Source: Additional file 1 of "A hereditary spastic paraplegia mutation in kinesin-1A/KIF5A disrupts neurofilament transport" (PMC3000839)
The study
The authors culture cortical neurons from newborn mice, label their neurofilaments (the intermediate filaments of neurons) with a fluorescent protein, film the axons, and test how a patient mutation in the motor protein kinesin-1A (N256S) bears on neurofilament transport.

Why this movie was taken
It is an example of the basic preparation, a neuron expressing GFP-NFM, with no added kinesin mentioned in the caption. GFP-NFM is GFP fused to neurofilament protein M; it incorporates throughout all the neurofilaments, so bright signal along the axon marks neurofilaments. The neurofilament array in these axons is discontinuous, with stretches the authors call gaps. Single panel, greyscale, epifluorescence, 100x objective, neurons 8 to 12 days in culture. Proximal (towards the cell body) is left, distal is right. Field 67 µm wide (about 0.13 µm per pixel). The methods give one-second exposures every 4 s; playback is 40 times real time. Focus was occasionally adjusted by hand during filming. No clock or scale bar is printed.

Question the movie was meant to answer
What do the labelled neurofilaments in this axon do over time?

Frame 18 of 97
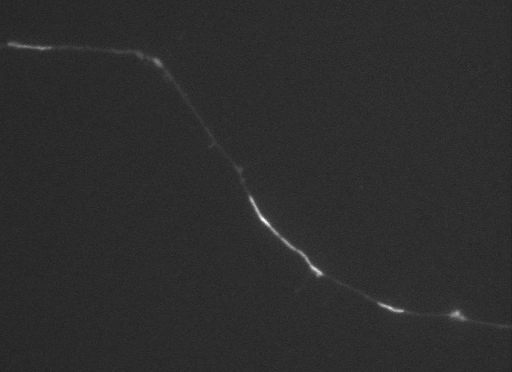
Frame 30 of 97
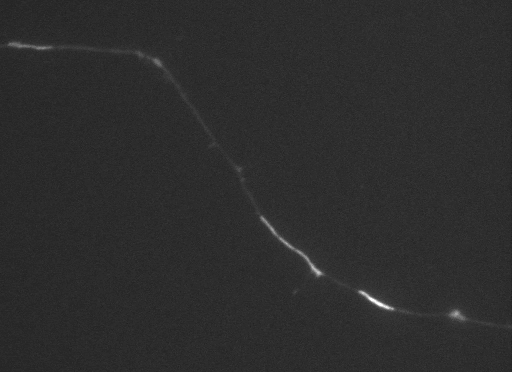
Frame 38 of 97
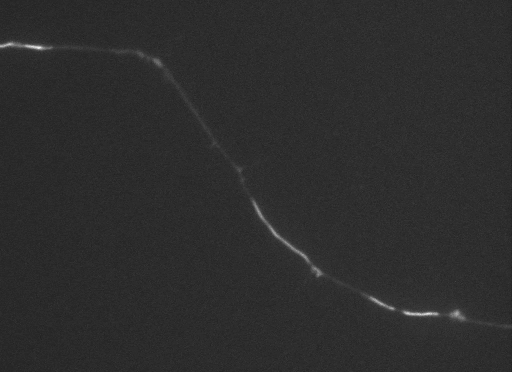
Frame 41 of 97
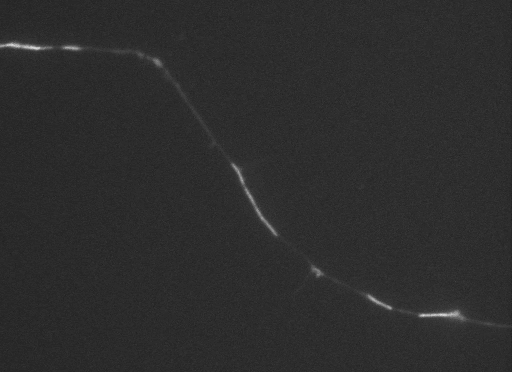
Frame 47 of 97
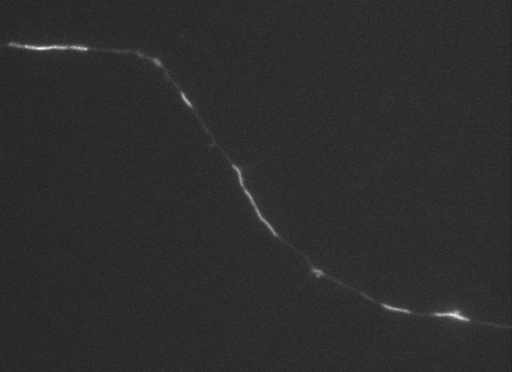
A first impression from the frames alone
The retrograde filament slips distally each time an anterograde filament slides along it. In all three encounters the long filament interrupts its mainly retrograde travel and shifts distally while overlapped: about 2.5 µm with the first filament (frames 18-30), about 0.8 µm with the short one (56-61) and about 1 µm with the 8 µm one (66-69). It moves retrograde at other times. This could be transient mechanical coupling between neighbouring neurofilaments (side-arm contacts or shared motors), so that one polymer's motors briefly drag another before slipping. If so, filaments would not be fully independent cargoes, and some reversals would come from neighbours and not from a motor switch. Against this, in the first encounter the long filament stopped as its partner ran fastest, and it also wavered about 1 µm with no partner nearby (30-38, 47-50). Three events in one axon could be chance.

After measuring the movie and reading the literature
Passing neurofilaments do not clearly drag each other
A nerve-cell filament shifts distally during all three passes by other filaments, but 8 of its 11 such shifts come when nothing is passing, about what chance predicts, so the coincidences are not evidence that filaments drag one another.

Against the claim first: the key test, whether distal movement is commoner in overlap, finds no significant excess, and cause cannot be tested with one colour.

Neurofilaments in these axons travel in short bouts in both directions, with pauses and reversals. The first reader saw the long, mainly retrograde filament shift distally whenever an anterograde filament slid along it, and suggested mechanical coupling.

The shifts are there, in 3 of 3 encounters: 2.4, 0.8 and 1.0 µm, against per-frame jitter near 0.14 µm and no drift. Only the first is sustained. The other two are single 4 s steps in overlaps during which the filament went 3.1 and 11.6 µm the other way, and at the second contact it jumped 2.4 µm retrograde, opposite to drag.

The selective part fails. Eight of 11 distal excursions occur with no partner on the filament; three fall in overlap, where 2.8 are expected from time alone. The distal rate is 0.19 v 0.13 µm per frame (p = 0.26), leaning weakly towards the reader, while mean velocity is more retrograde in overlap. Random windows reproduce 'a shift in all three' 10-13% of the time. In the first encounter the drift stops while the partner, still overlapping, runs at 1.6-2.6 µm per frame. Partners are not measurably slowed by overlap.

Five other passes by an anterograde filament over a single filament could be measured. Four show no sustained distal shift: the 4 µm filament twice (one fit is ambiguous for two frames), a speck in S2, and S5, with added wild-type kinesin, where only the distal edge could be read. The S5 filament later moved 3.3 µm distally alone. The fifth, in S2, drifted about 3 µm distally under an arriving filament, so coupling is not excluded. Two S2 residents stayed put as a retrograde filament crossed.

The simplest account is ordinary bidirectional movement. Rises of 0.7 µm or more follow 7 of 11 retrograde runs, but I did not test that against chance; motor switch, recoil and drag remain untested.

The source paper quantifies such bouts and discusses tug-of-war. Its text as read and Figs 2-5 do not treat passing filaments. Vesicle reversal without regulators (PMC10662051) and direction change after a head-on cargo collision (PMC10645962) are published, neither for neurofilaments.

Two-colour filaments and many pooled encounters would decide it. Three coincidences on one filament do not exceed chance.

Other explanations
A. Transient side-arm or motor coupling (reader's reading). For: both filaments creep together at frames 19-22 of enc 1; the S2 resident's distal edge drifts from about 30.0 to 33.3 µm under an arriving filament (frames 26-56); weak excess of distal rate. Against: net direction wrong in encs 2 and 3, no speed relation in enc 1, no partner braking, 4 of 5 other passes without a sustained shift. About 10% for any real coupling here, concentrated in enc 1.
B. Recoil or tug-of-war at the end of a retrograde run. For: rises of at least 0.7 µm follow 7 of 11 runs, 4 of those 7 with no partner on the filament. Against: 4 of 11 give 0.5 µm or less, and I did not test this rate against chance. A possible sub-case of the best explanation.
C. Edge misassignment in overlap. For: the proximal end is hidden at 18-21, and the distal end meets the varicosity at 55-56 µm. Against: the free distal end moves 53.8 to 54.9 at frames 19-22 and the fit agrees. Under 5%.
D. Drift or refocus: drift excluded by fixed varicosities.

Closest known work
PMC3000839 (source; opened): same cells, bidirectional bouts and reversals of neurofilaments. This is nearest and covers the ordinary reading; it has no analysis of passing filaments.
PMC10645962 (opened, passages): in COS-7 cells a cargo changes direction after a head-on collision with another, plus tandem movement and hitchhiking. Same idea of a neighbour causing reversal; differs in cargo (not polymers) and cell.
PMC5665472 (opened, passages): NF-H tail phosphorylation fosters NF-NF associations that compete with transport. Same proposed contact; no passing events in the passages read.
PMC10662051 (opened, passages): reconstituted vesicles reverse by stochastic motor engagement without regulators. Supports reversal without a neighbour; vesicles in vitro.
PMC9410771, PMC10035772 (abstracts only): neurofilament movement is bidirectional in vivo, and intermittent and bidirectional in culture.
Left as new: only a count of passes v free time, with a null result.

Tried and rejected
Edge tracking, two-filament fits, excursion counts, circular-shift, rigid-shift and random-window tests, a run-end test, partner-speed tests, and kymographs of S2, S3 and S5.

4 µm filament: under the first filament it fits at 63.1 (frame 28), 62.0-62.3 (30-31), then 63.1-62.8 (32-37). The 30-31 dip, and so a +1.1 µm return, is when the two nearly coincide and the fit is poorly determined; net change is about -0.3. Under the short filament it stays at 66.8-67.1. It jumps +2.1 µm (46-47) with nothing on it.

S5: the proximal edge could not be read in overlap (35.4-39.0 by gradient), so 'unmoved' rests on the distal edge: 40.9 before, 40.6-40.9 during, 41.0 after.

Limits: one filament, hidden ends, 4 s sampling, one colour, 97 frames, low power.

